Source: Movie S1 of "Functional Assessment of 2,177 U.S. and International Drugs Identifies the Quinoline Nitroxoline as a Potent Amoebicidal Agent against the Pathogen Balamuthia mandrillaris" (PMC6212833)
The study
The authors test clinically approved drugs, including the antibiotic nitroxoline, on Balamuthia mandrillaris, an amoeba that infects the human brain. In one part they culture slices of primary human cortical tissue (300 µm thick, on culture inserts), with or without added amoebae, and with drug or with vehicle (DMSO) only.

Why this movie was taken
It is the uninfected, untreated control of the brain slice experiment. No amoebae were added and the slice received vehicle only; in this experiment the medium was changed at 20 h to remove drug or vehicle. The movie shows the edge of one slice 4 days after the start of culture. It is a single-panel bright-field time-lapse of live tissue, with no fluorescent marker or stain, so colours do not report any molecule. The printed clock runs from 0 to 120 seconds over 13 frames, about 10 s apart. Scale bar 200 µm.

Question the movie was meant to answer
What does the edge of an uninfected, vehicle-only slice look like after 4 days in culture, and how much, if at all, do cells move there over two minutes?

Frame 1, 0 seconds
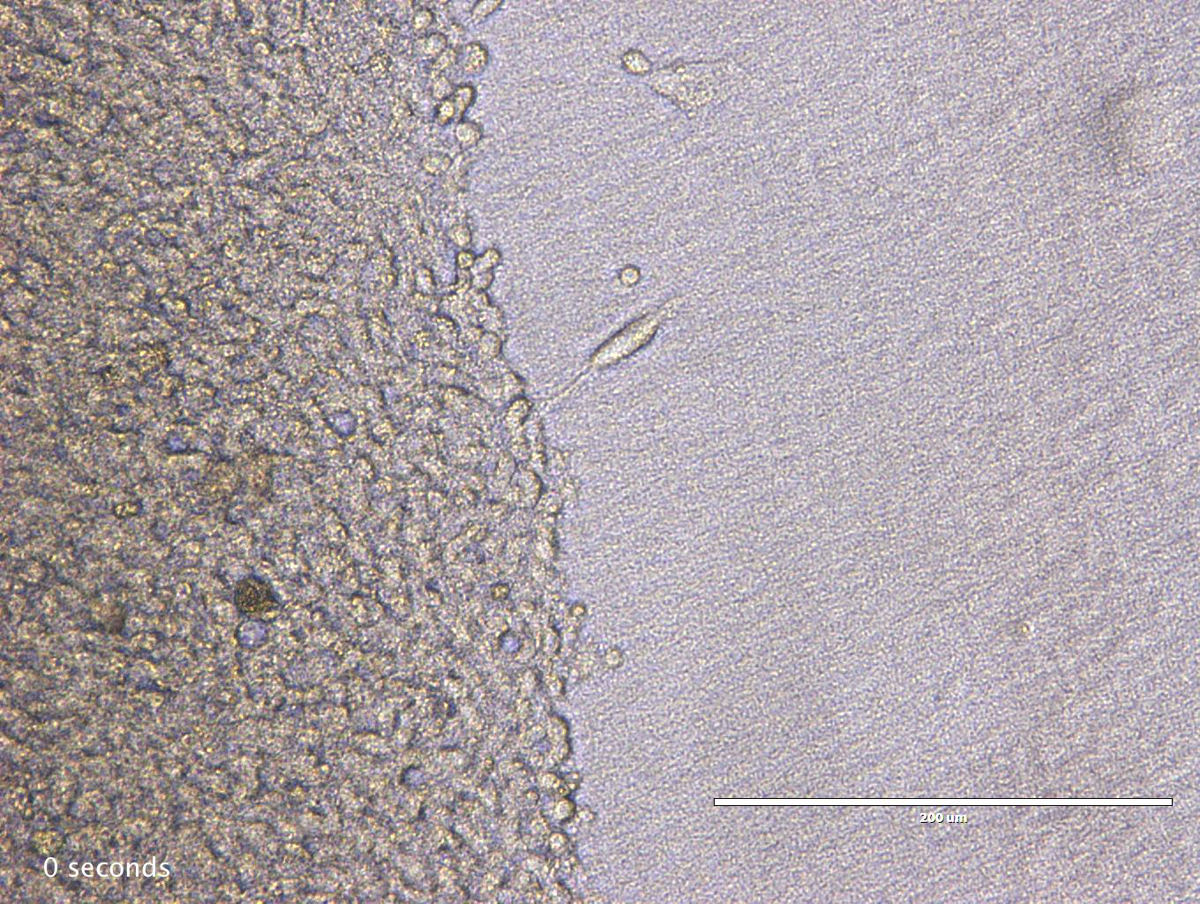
The slice is living human cortex: neurons, glia and probably vessel cells packed in a felt of processes, kept alive on an insert by medium from below and oxygen from above. Cutting severs processes and kills cells at the face. In other slice cultures, surviving glia and microglia then clear debris, and some cells crawl out onto the membrane. *Balamuthia* would attack this tissue by contact and ingestion; with no amoebae or drug here, the movie shows what culture alone does and how much human cells move in two minutes, the baseline against which amoeba movement and damage can be judged.

After four days the tissue still holds together as a dense, continuous sheet with a well-defined border. Rounded cells about 10 µm across bulge from that border, probably loosened or dying cells from the cut, though healthy rounded cells look the same unstained. A spindle-shaped cell with a body about 35 µm long has stretched a thin process back toward the slice, and a flatter, spread cell lies farther out; both are attached and polarised, so probably glial or mesenchymal cells that migrated out. A dark, granular body inside the slice may be a dying or debris-laden cell. One frame cannot show movement.

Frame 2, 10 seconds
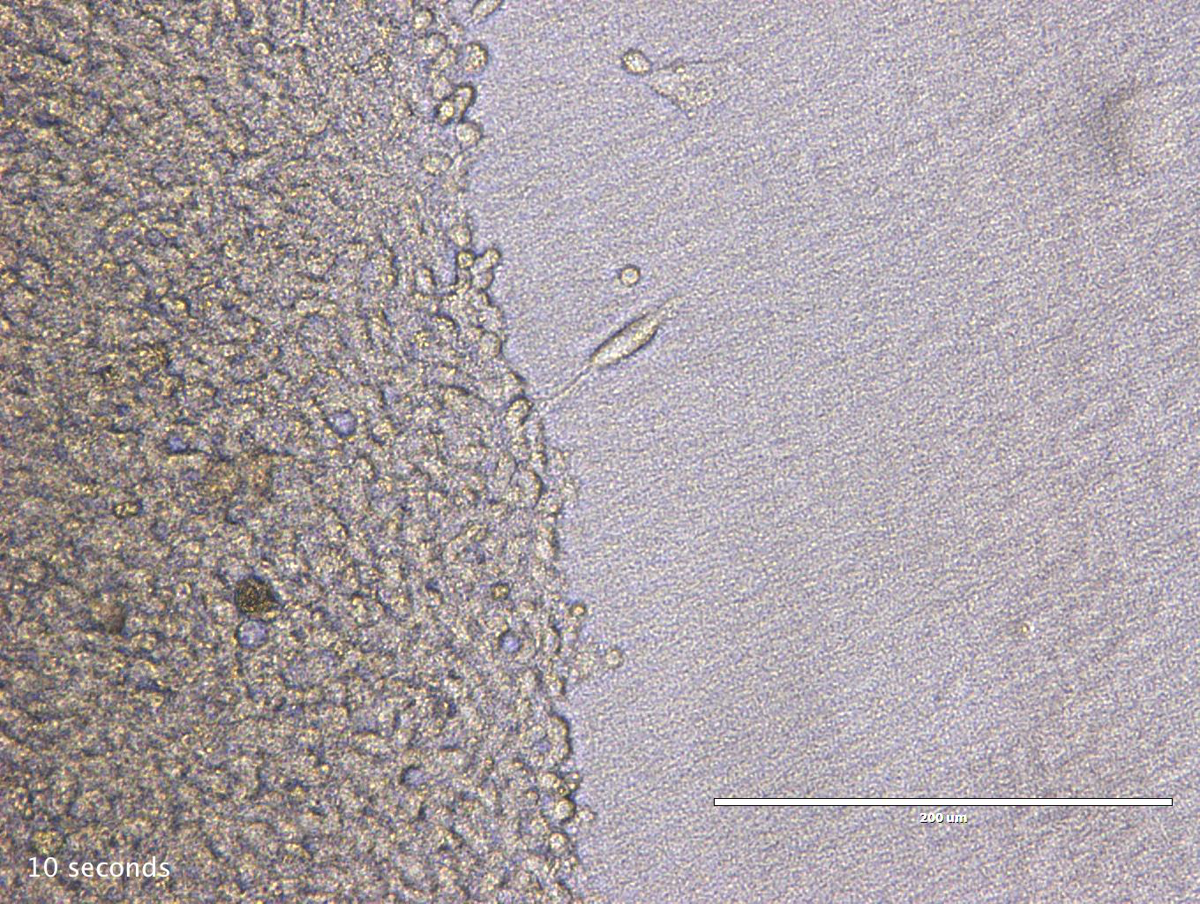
The cells at the slice edge hold their positions and shapes over these ten seconds. The spindle-shaped cell keeps its body and its thin process toward the tissue, the rounded cells along the border neither detach nor bleb visibly, and the flatter cell farther out keeps its outline. The lone round cell near the spindle cell does not drift either, so it is probably settled on or stuck to the membrane.

This stillness does not mean the cells are dead or unable to move. Crawling glia and fibroblast-like cells in other cultures cover roughly 10 to 60 µm per hour, or less than 0.2 µm in ten seconds, which is too little to resolve here. Actin turnover and adhesion remodelling could be continuing unseen. What the interval does exclude is fast shape change or displacement of more than about a micrometre among the distinct cells at and beyond the border.

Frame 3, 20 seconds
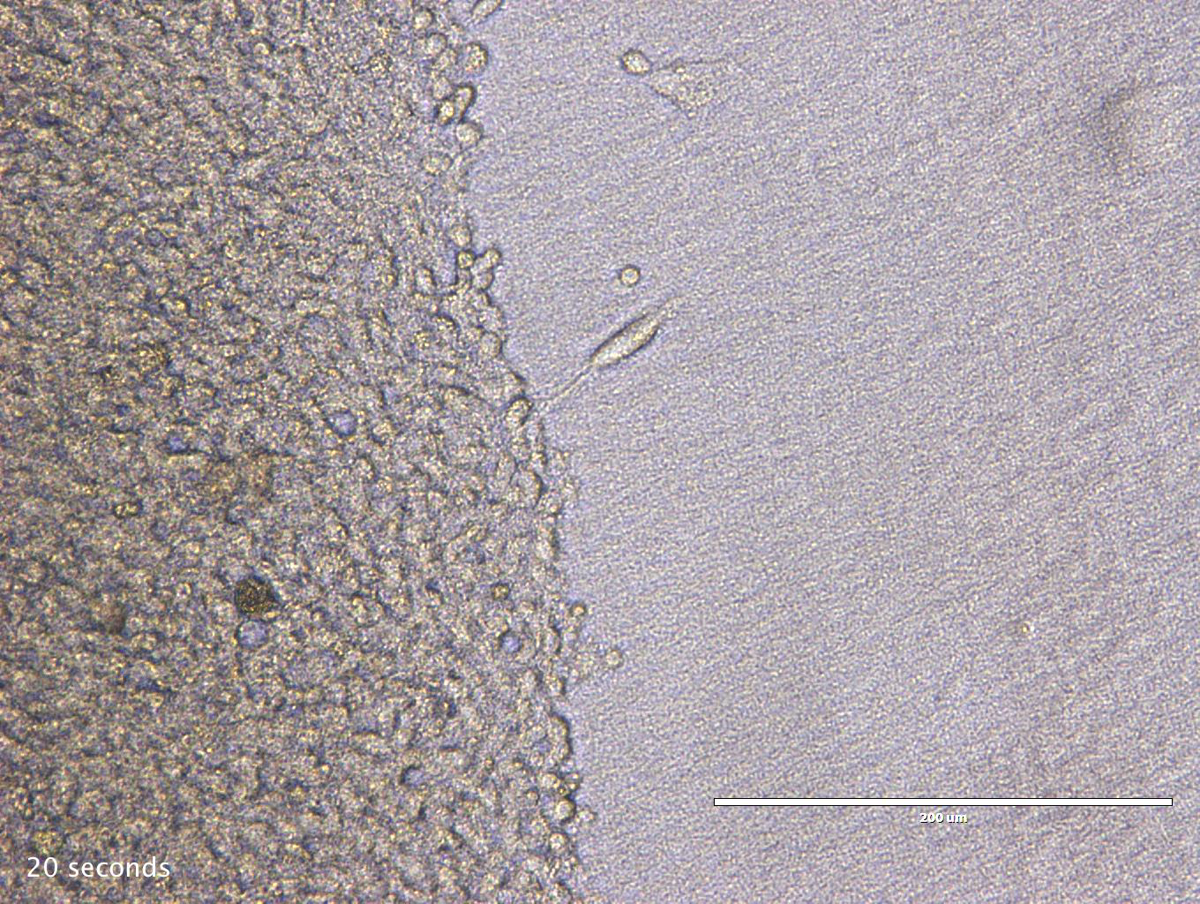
The cells inside the slice hold their places over this interval; none visibly moves, swells or bursts. The dark granular body keeps its outline beside the clear, round profile that touches it, but its fine granules shift slightly more than the texture of the tissue around it. A loose interior would allow that, as in a phagocyte packed with debris, although thermal jostling inside a swollen dead cell could look similar. Its steady outline counts against active apoptotic blebbing: in human embryonic stem cells an apoptotic bleb forms in about 7 seconds and takes about a minute to retract (PMC6414319).

Outside the slice, the rounded cell beside the flat, spread cell shows the first change: a small refractile spot stands out just off its margin on the side facing the tissue. It could be the start of a protrusion or a particle touching the cell. The spindle-shaped cell and the border cells do not move.

Microglia may still be surveying this tissue. In mouse cortex their processes advance toward damage at about 1.6–2.6 µm per minute (PMC6513965), only a few tenths of a micrometre in ten seconds, and such fine processes would be lost in this dense tissue.

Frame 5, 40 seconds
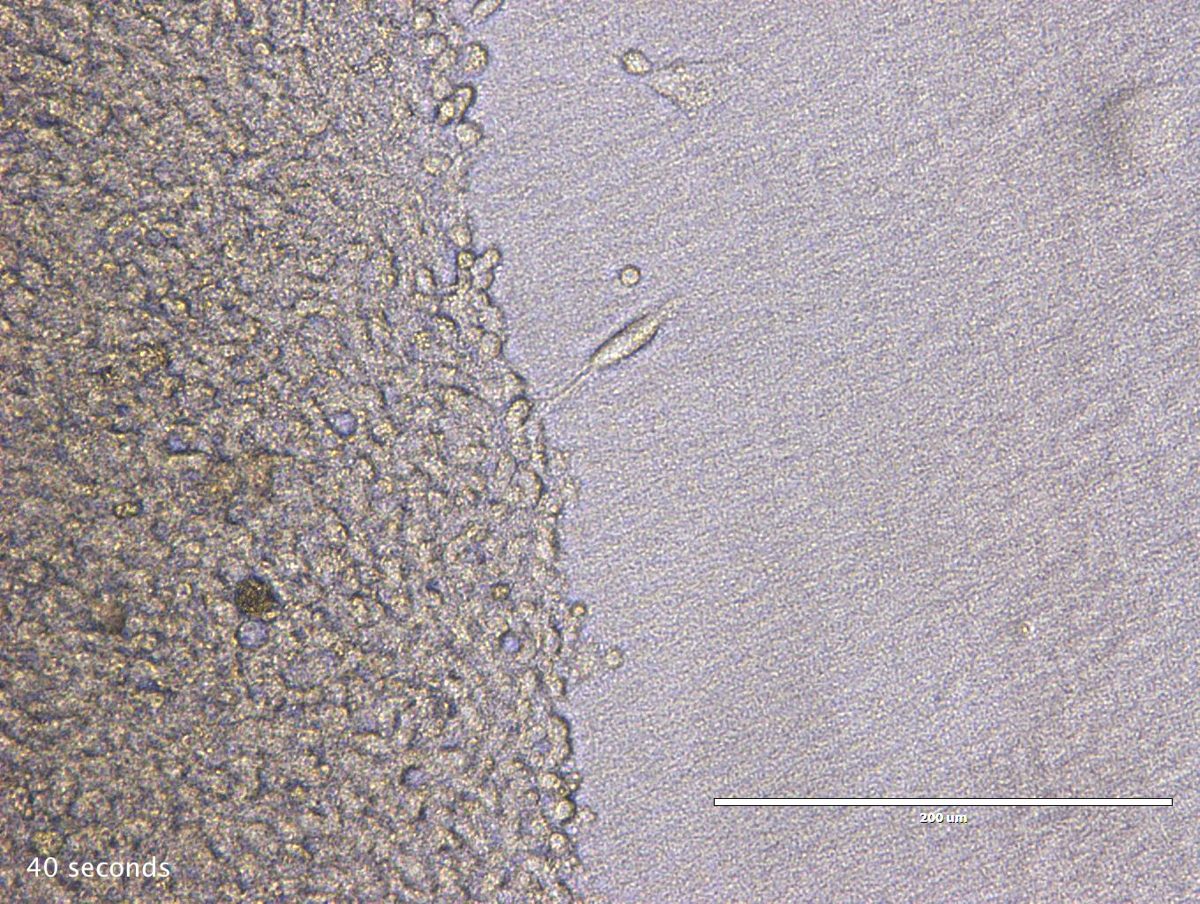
The rounded cell beside the flat, spread cell is putting out a thin protrusion toward the slice, while the bodies of all the cells stay put. A fine dark extension now projects from its margin, and the refractile spot beside it lies nearly 2 µm from where it was first seen near the cell. An actin-driven filopodium or the edge of a thin lamella would fit this speed; a particle carried along by the cell is also possible.

The spindle-shaped cell keeps its grip at both ends. It is bipolar: besides the long process reaching the slice border, a shorter one tapers outward, and neither extends, retracts or buckles. In other crawling cells a stretched tail that loses its adhesions usually shortens within seconds to minutes, so this one probably remains anchored. Its shape fits a migrating glial precursor or a fibroblast-like vessel cell, but does not show which end leads.

In the untreated, infected slice filmed the same way, *Balamuthia* trophozoites reshape their whole bodies and typically shift by about 1–5 µm in 40 seconds, the fastest by about 10 µm. No cell body here does this, so crawling amoebae should be easy to tell from resident cells.

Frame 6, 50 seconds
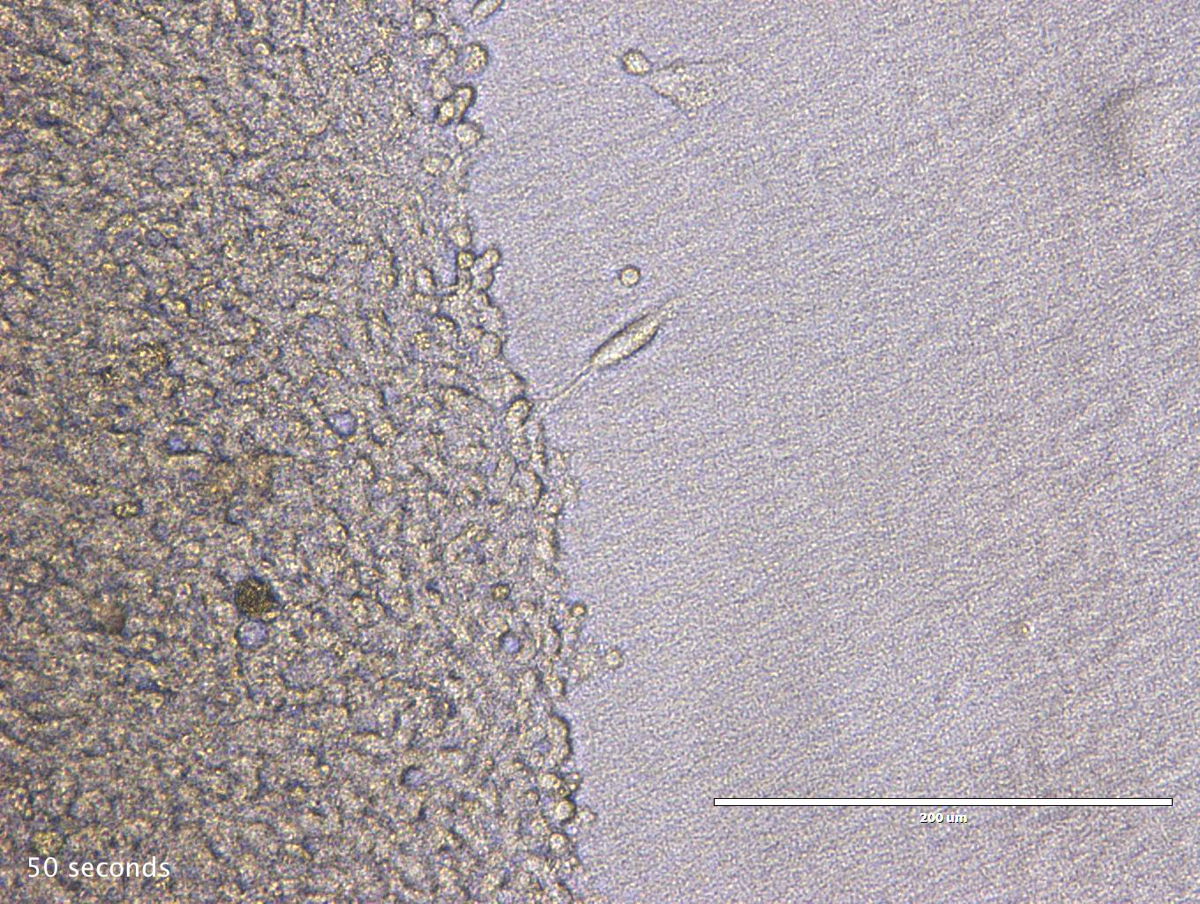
The tissue architecture holds, but the dark granular body is not static inside. Over the 50 seconds so far its granules have rearranged more than the texture of the surrounding tissue, within an outline that stays put. That suggests a fluid interior in which organelles or ingested debris can move. A living phagocyte fits well, but Brownian motion inside a dead, swollen cell is not excluded.

The several clear, round profiles scattered through the tissue, each roughly 10 µm across, keep their size and sharp rims. A tiny speck wobbles inside the one touching the dark body, so that profile is probably fluid-filled: a vacuole, a swollen cell or a gap left by a lost cell. None balloons, ruptures or closes at a visible rate, so they probably formed earlier in culture. Slow swelling, which in injured cells can take many minutes, remains possible.

The rounded cell beside the flat cell keeps its thin protrusion toward the slice, with the refractile spot now about 2.5 µm from where it was first seen. Something this extended and persistent is less like a round bleb than a filopodium or thin lamella.

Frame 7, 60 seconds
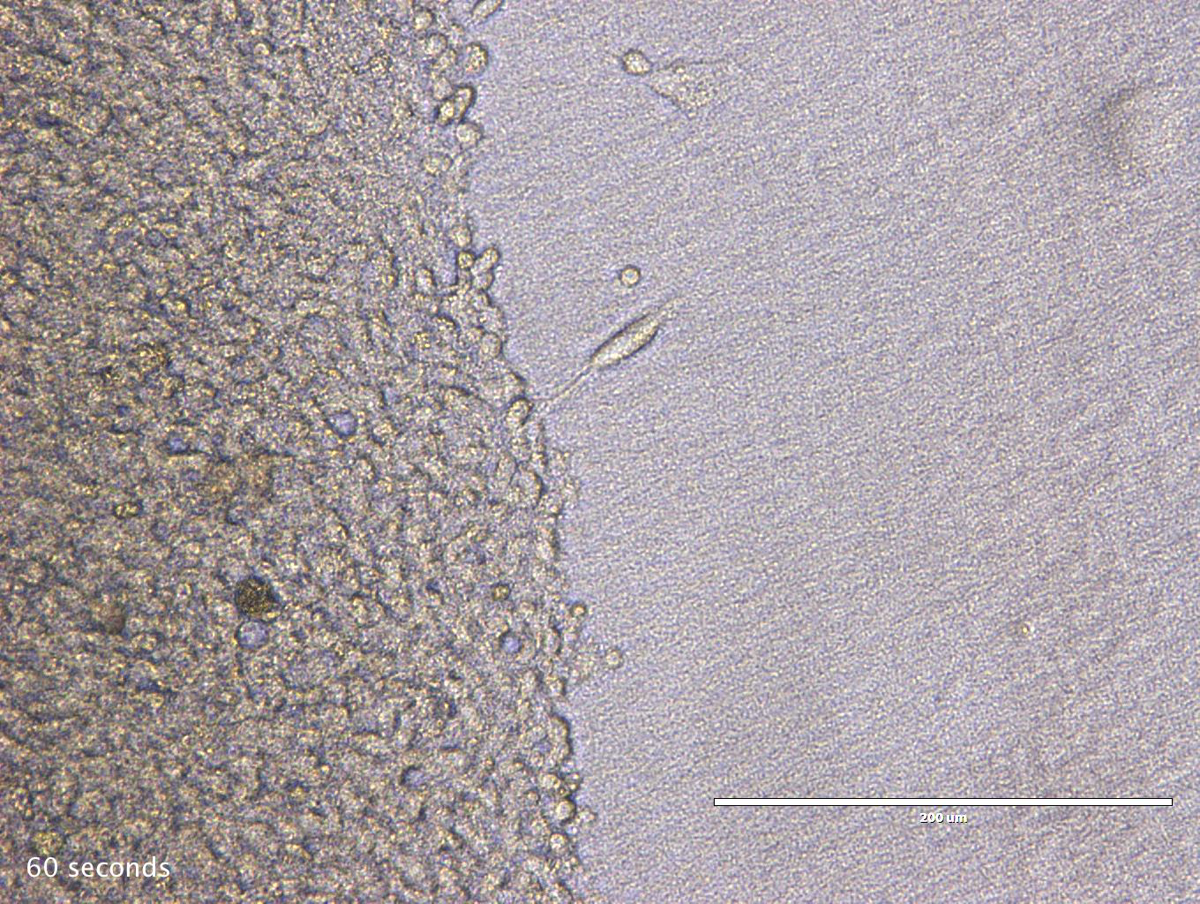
One cell in a small cluster on the slice border shifts abruptly during these ten seconds, after barely changing for the previous fifty. Its outer end swings by roughly half a micrometre, while the neighbours it touches stay almost where they were. So sudden and local a step fits an adhesion giving way or a brief contraction in a cell held at its base; passive settling of a loosened cell would also do it, so the step does not prove the cell is alive.

The flat, spread cell beyond the border changes only slowly. In other spreading cells, active lamellipodia advance or fold back at roughly one to several micrometres per minute. This cell's lower corner has drawn in by only about 0.3 µm in the first minute, and its granular interior has altered slightly. It is probably well attached, adjusting its edge without vigorous ruffling.

The rounded cell beside it still holds out its thin protrusion toward the slice. No engulfment or separation joins or parts the two. They could be two migrants, or a phagocyte beside another cell; closeness alone does not show that they interact.

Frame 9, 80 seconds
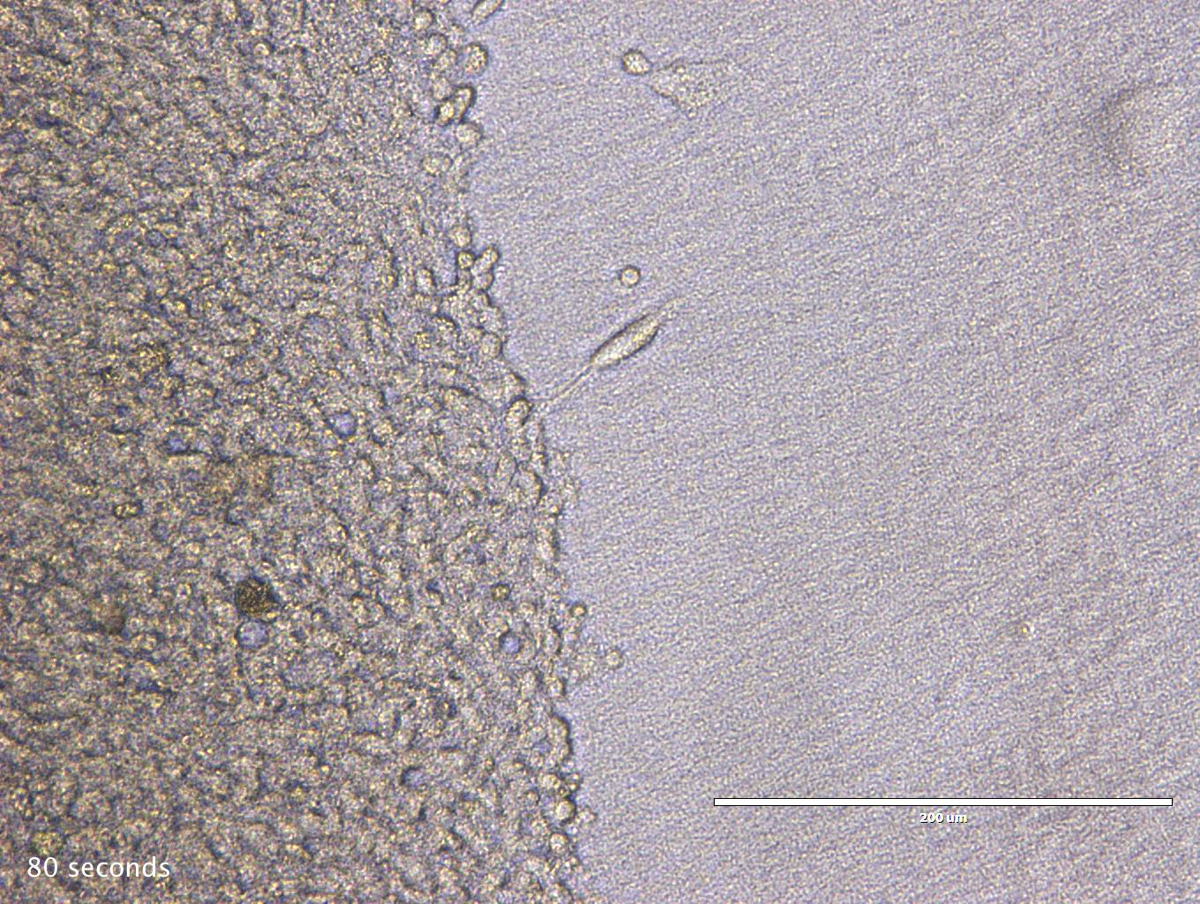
The thin protrusion from the rounded cell beside the flat cell is fading by 80 seconds, while the refractile spot ahead of it has moved farther out, to about 3.5 µm from where it was first seen. The protrusion may be retracting or flattening out of focus with the spot at its far edge, or a particle may be leaving the cell. The cell body itself stays in place, so this is local edge activity, not crawling.

The border cell that stepped earlier keeps its new position and does not spring back, so the step was a lasting small rearrangement. The other rounded cells along the border keep their outlines. In human embryonic stem cells, apoptotic blebs form in about 7 seconds and retract over about a minute (PMC6414319), so large, vigorous blebs should have shown by now. These cells are probably not in that phase of death, but they could be healthy, dying quietly or already dead.

The lone round cell near the spindle-shaped cell stays fixed although tiny specks in the same open area jiggle. A free cell about 9 µm across should wander a few micrometres in this time by Brownian motion, so this one is probably stuck to the substrate. Sticking does not require a living cell.

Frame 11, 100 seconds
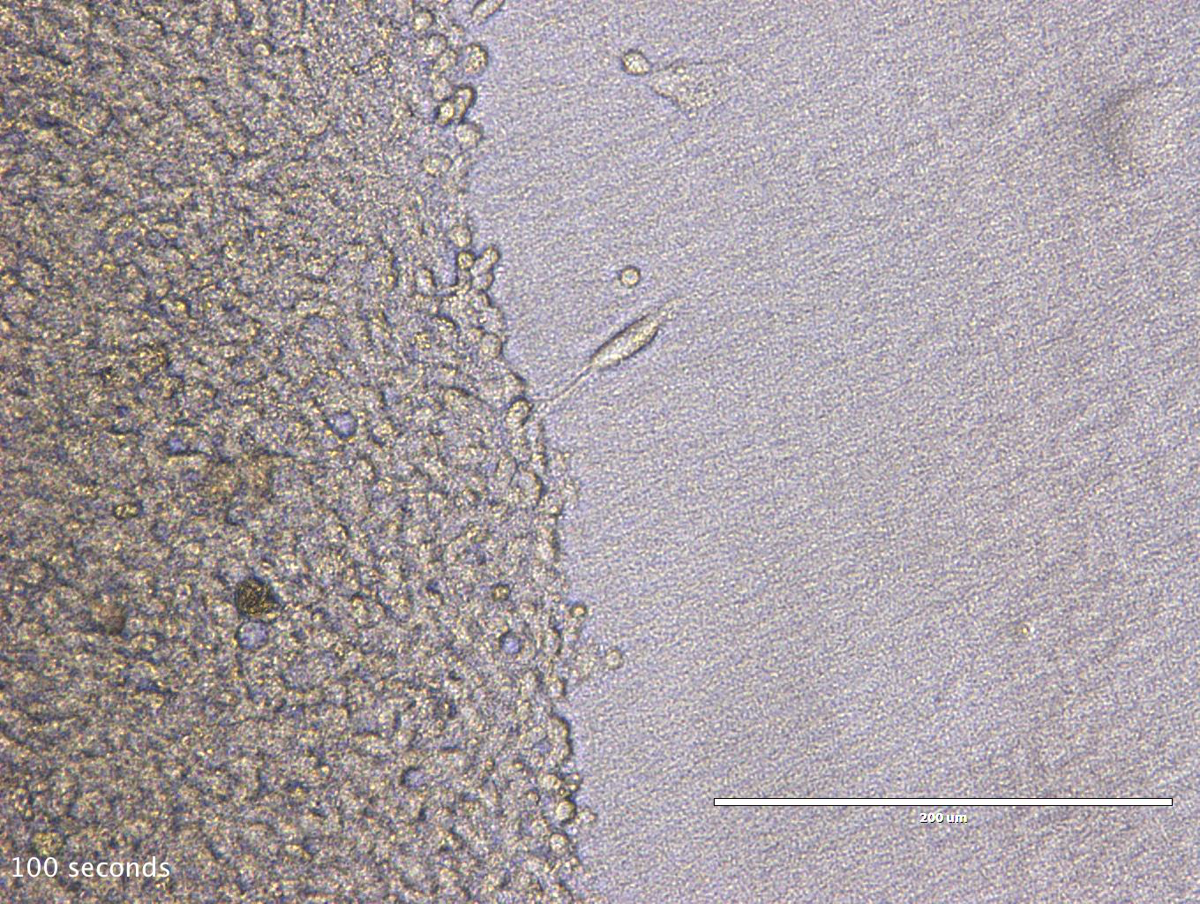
The spindle-shaped cell is at rest: its body and both processes have stayed within about 0.1 µm over 100 seconds. Steady crawling at 60 µm per hour would have carried it about 1.7 µm, so it is moving at no more than a few micrometres per hour, pausing between steps or not migrating. Cultured mouse cortical neurons advance in steps lasting about 2–5 minutes, up to roughly eight steps an hour, and some do not move for half an hour (PMC2440755), so this window cannot choose among these.

The rounded cell near the flat cell keeps its place, but the refractile spot that came away from its margin has reached about 5 µm out. Its net outward course looks less like random jiggling than like the edge of a thin protrusion or something carried on one.

The border as a whole neither pulls back nor spreads visibly; its lower part may have crept outward by about a tenth of a micrometre, which a slight focus change could mimic. Adhesion and the mesh of processes probably hold the tissue together, with any recoil from cutting long finished. Slow contraction, outgrowth or thinning over hours would not show here.

